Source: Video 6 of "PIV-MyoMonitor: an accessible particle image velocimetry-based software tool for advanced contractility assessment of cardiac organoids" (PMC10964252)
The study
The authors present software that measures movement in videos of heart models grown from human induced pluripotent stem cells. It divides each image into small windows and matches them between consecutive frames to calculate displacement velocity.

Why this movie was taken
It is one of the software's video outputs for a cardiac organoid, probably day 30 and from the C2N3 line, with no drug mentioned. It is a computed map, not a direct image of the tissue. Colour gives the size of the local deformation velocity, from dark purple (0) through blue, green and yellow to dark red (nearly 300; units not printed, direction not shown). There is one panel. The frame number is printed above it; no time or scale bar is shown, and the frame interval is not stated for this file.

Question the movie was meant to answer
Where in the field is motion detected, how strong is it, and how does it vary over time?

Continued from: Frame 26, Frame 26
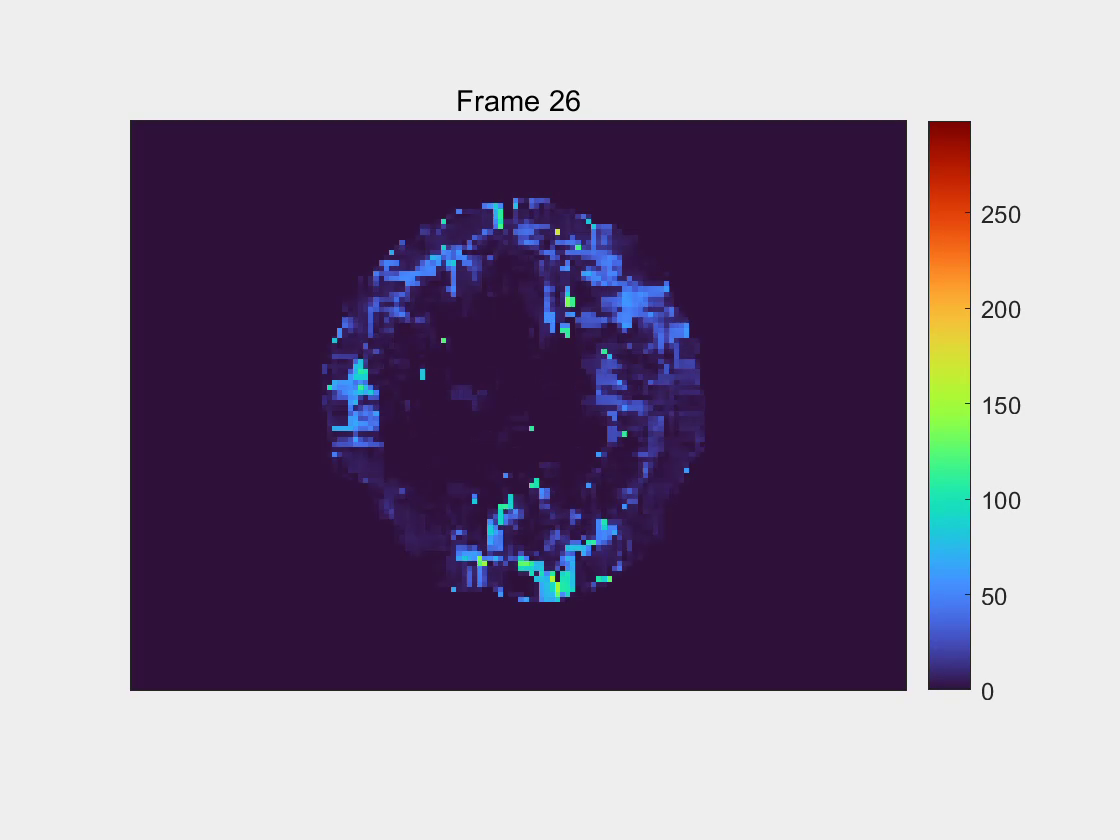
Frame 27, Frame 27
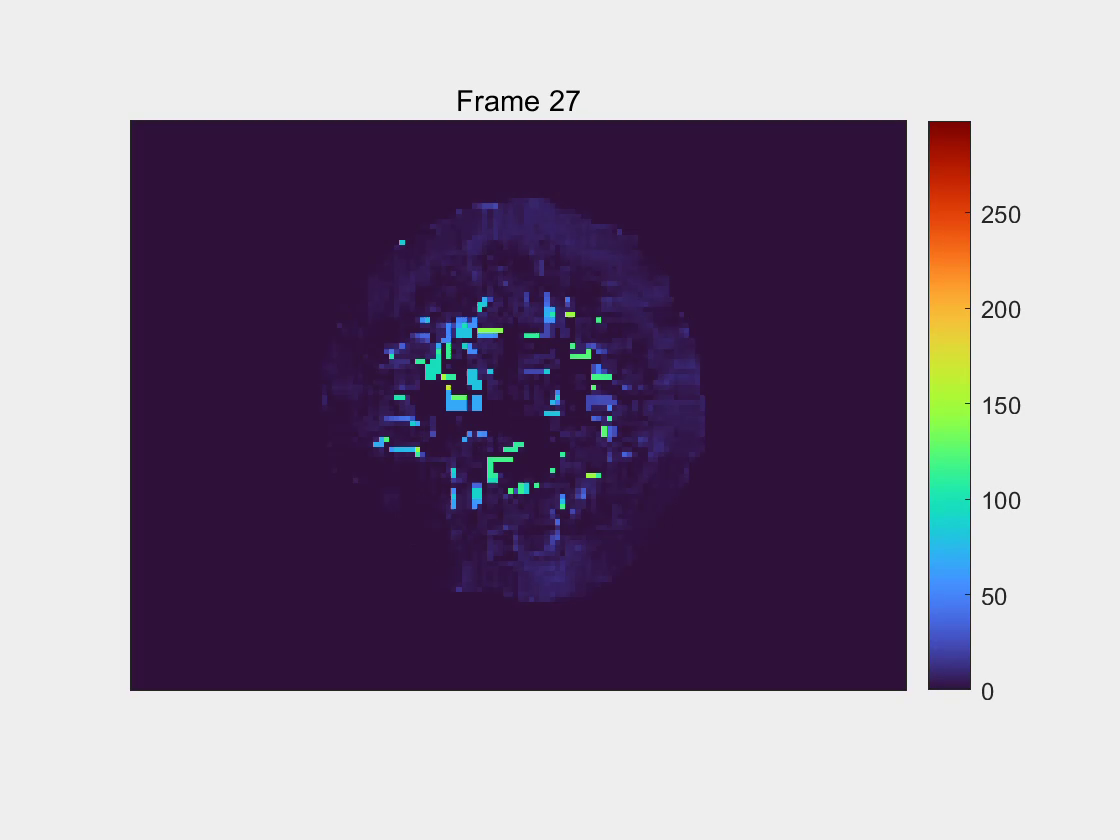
The organoid has entered the slow tail of its third relaxation, as its remaining elastic strain runs down. As in frames 7 and 17, the fast rim patches give way to a smooth band of about 4 to 8 units along the top, right side and bottom, fainter on the left and nearly absent at the lower left. The bright-field outline creeps about 0.2% of its radius, back toward rest.

The interior tells a different story: fragments of about 50 to 150 units fill it, as at frames 9 and 18. These bursts fall exactly nine frames apart while the tissue beats every ten, arriving six, five and now four steps after onset. An inner region beating independently at its own rate could do this, but coupled tissue should move smoothly, drag its neighbours and return. The bright-field background around the organoid also changes at each burst, so a periodic refresh in the compressed source video is the likely cause, exposing the dark core to mismatches. The left-sided fragments are therefore no evidence for delayed recoil. If onset recurs at frame 33, a burst near frame 36 would coincide with fast recoil.

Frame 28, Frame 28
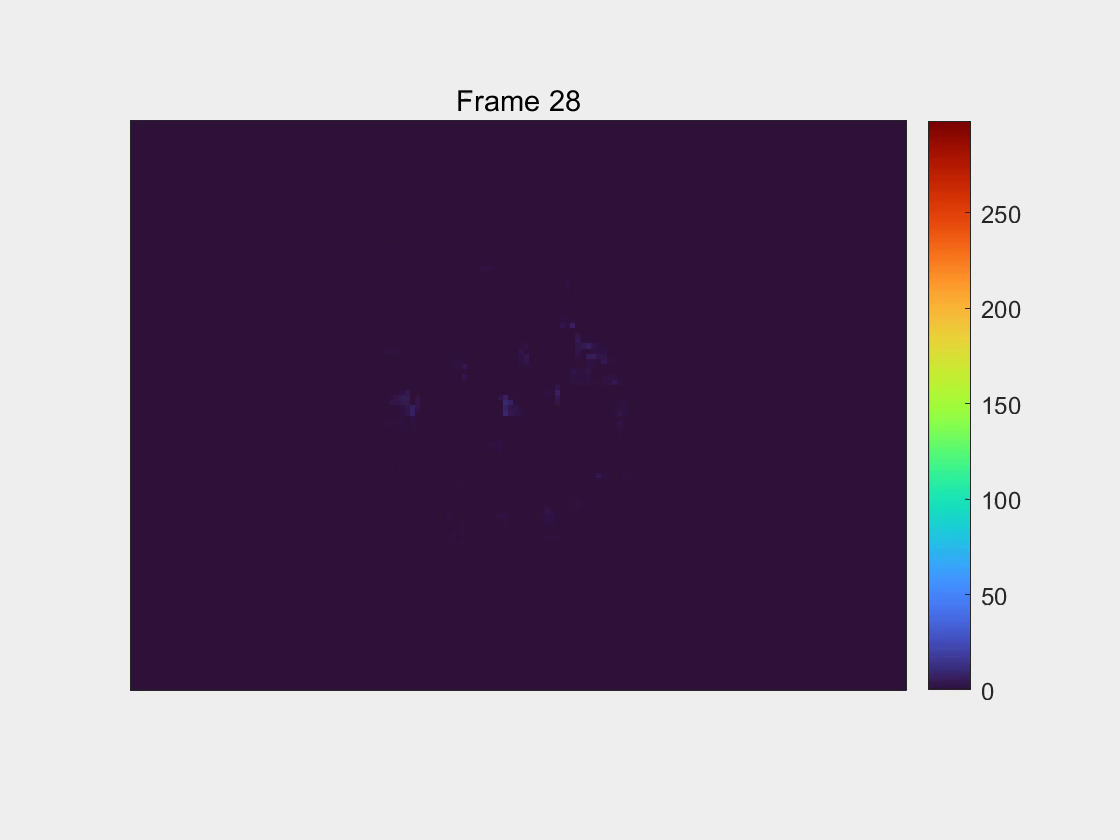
The organoid reads as nearly motionless, but its relaxation has probably not ended this abruptly. The smooth rim band of frame 27 has gone in one step, although at the same stage of the second beat, frame 18, the shell still showed a trace of recoil. Passive strain normally runs down gradually as the last myosin heads detach, so either this beat finished slightly sooner or a slow residual movement is being hidden.

The second is more likely. The bright-field outline is unchanged all the way around in this step, yet parts of it still sit up to about 0.3% of the radius from the position held before the first beat. That combination fits a repeated source frame that hides the last creep, as the sudden stops within each beat do.

The interior fragments of about 50 to 150 units have also vanished without return motion. A repeated frame would silence anything, so their loss alone proves little; the background change that came with them remains the better evidence for mismatches over deep tissue contracting. The remaining interior specks, all below about 20 units, are too weak and scattered to count as movement.

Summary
In such organoids, electrically coupled cardiomyocytes typically fire together. Calcium entry and sarcoplasmic reticulum release (both shown in iPSC cardiomyocytes, PMC3069979) let myosin shorten the tissue, and calcium removal lets stored strain return it to shape. The map shows only the resulting speed, not calcium, voltage, force or direction; a matching bright-field recording of the same organoid supplies direction.

The organoid rested at frame 1, then beat with onsets at frames 3, 13 and 23. In each beat, much of the rim moved for two steps (3–4, 13–14, 23–24), most likely contraction. It appeared to stop for one step (5, 15, 25), recoiled (6, 16, 26), and then slowed (7, 17, 27). The stops are most likely repeated source frames: the bright-field outline stays displaced and unchanged all the way around. Similar stops later fall partway through a swing (frame 43). The third tail vanished at frame 28, also a likely repeat, and a faint rim trace returned at frame 29. Two more beats follow, with onsets at frames 32–33 and 42. Interior bursts every nine frames (9, 18, 27, 36, 45) coincide with changes in the whole background, so they come mostly from source-video refreshes.

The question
The movie answers this partly. Readable motion is confined mainly to the outer shell, strong along the upper rim, left edge and bottom and weak at the lower left (frames 3, 16, 24). Fast phases mostly read about 50–150 units, with windows above 200 that are often doubtful; the slow tail reads about 4–10 (frame 7), and rest is near zero (frame 1). Onsets are ten frames apart twice, then nine or ten. Repeated frames make each uncertain by one or two frames, so beats per minute and the length of the contracted phase cannot be read. Windows reading zero are not proof of stillness: the lower-left outline moves by about 1% of the radius where the map shows almost nothing.

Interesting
The organoid swings more than it shrinks. In bright field its outline area changes by well under 1%, while the body moves about 2% of its radius one way, turns, and returns. In each of the first three beats the lower-right rim quietens one step after onset (frames 4, 14, 24), and bright field confirms this. I am confident of the swing, but not of its cause: uneven muscle, stiffness, or the material lying against the lower left. Freeing or rotating the organoid, then staining troponin and collagen, would test this.

The core cannot be judged. It is almost black in bright field, so it could be contracting, passive or dying. In other cardiac spheroids, sizes above about 200 µm favour central necrosis (PMC10753388), but this organoid's size is not given here. Optical sections, viability staining and deep calcium imaging would separate these.

Each beat ends in a slow, smooth tail around most of the shell (frames 7, 17, 27). Bottom and upper right recover a similar fraction of their displacement, so one shared relaxation is enough. The tail could reflect lingering calcium, slow myosin detachment or viscoelastic recoil. I am confident of the tail, less of its cause. Faster imaging with calcium, plus partial SERCA inhibition, could distinguish them: calcium-limited relaxation should lengthen with the calcium decay.

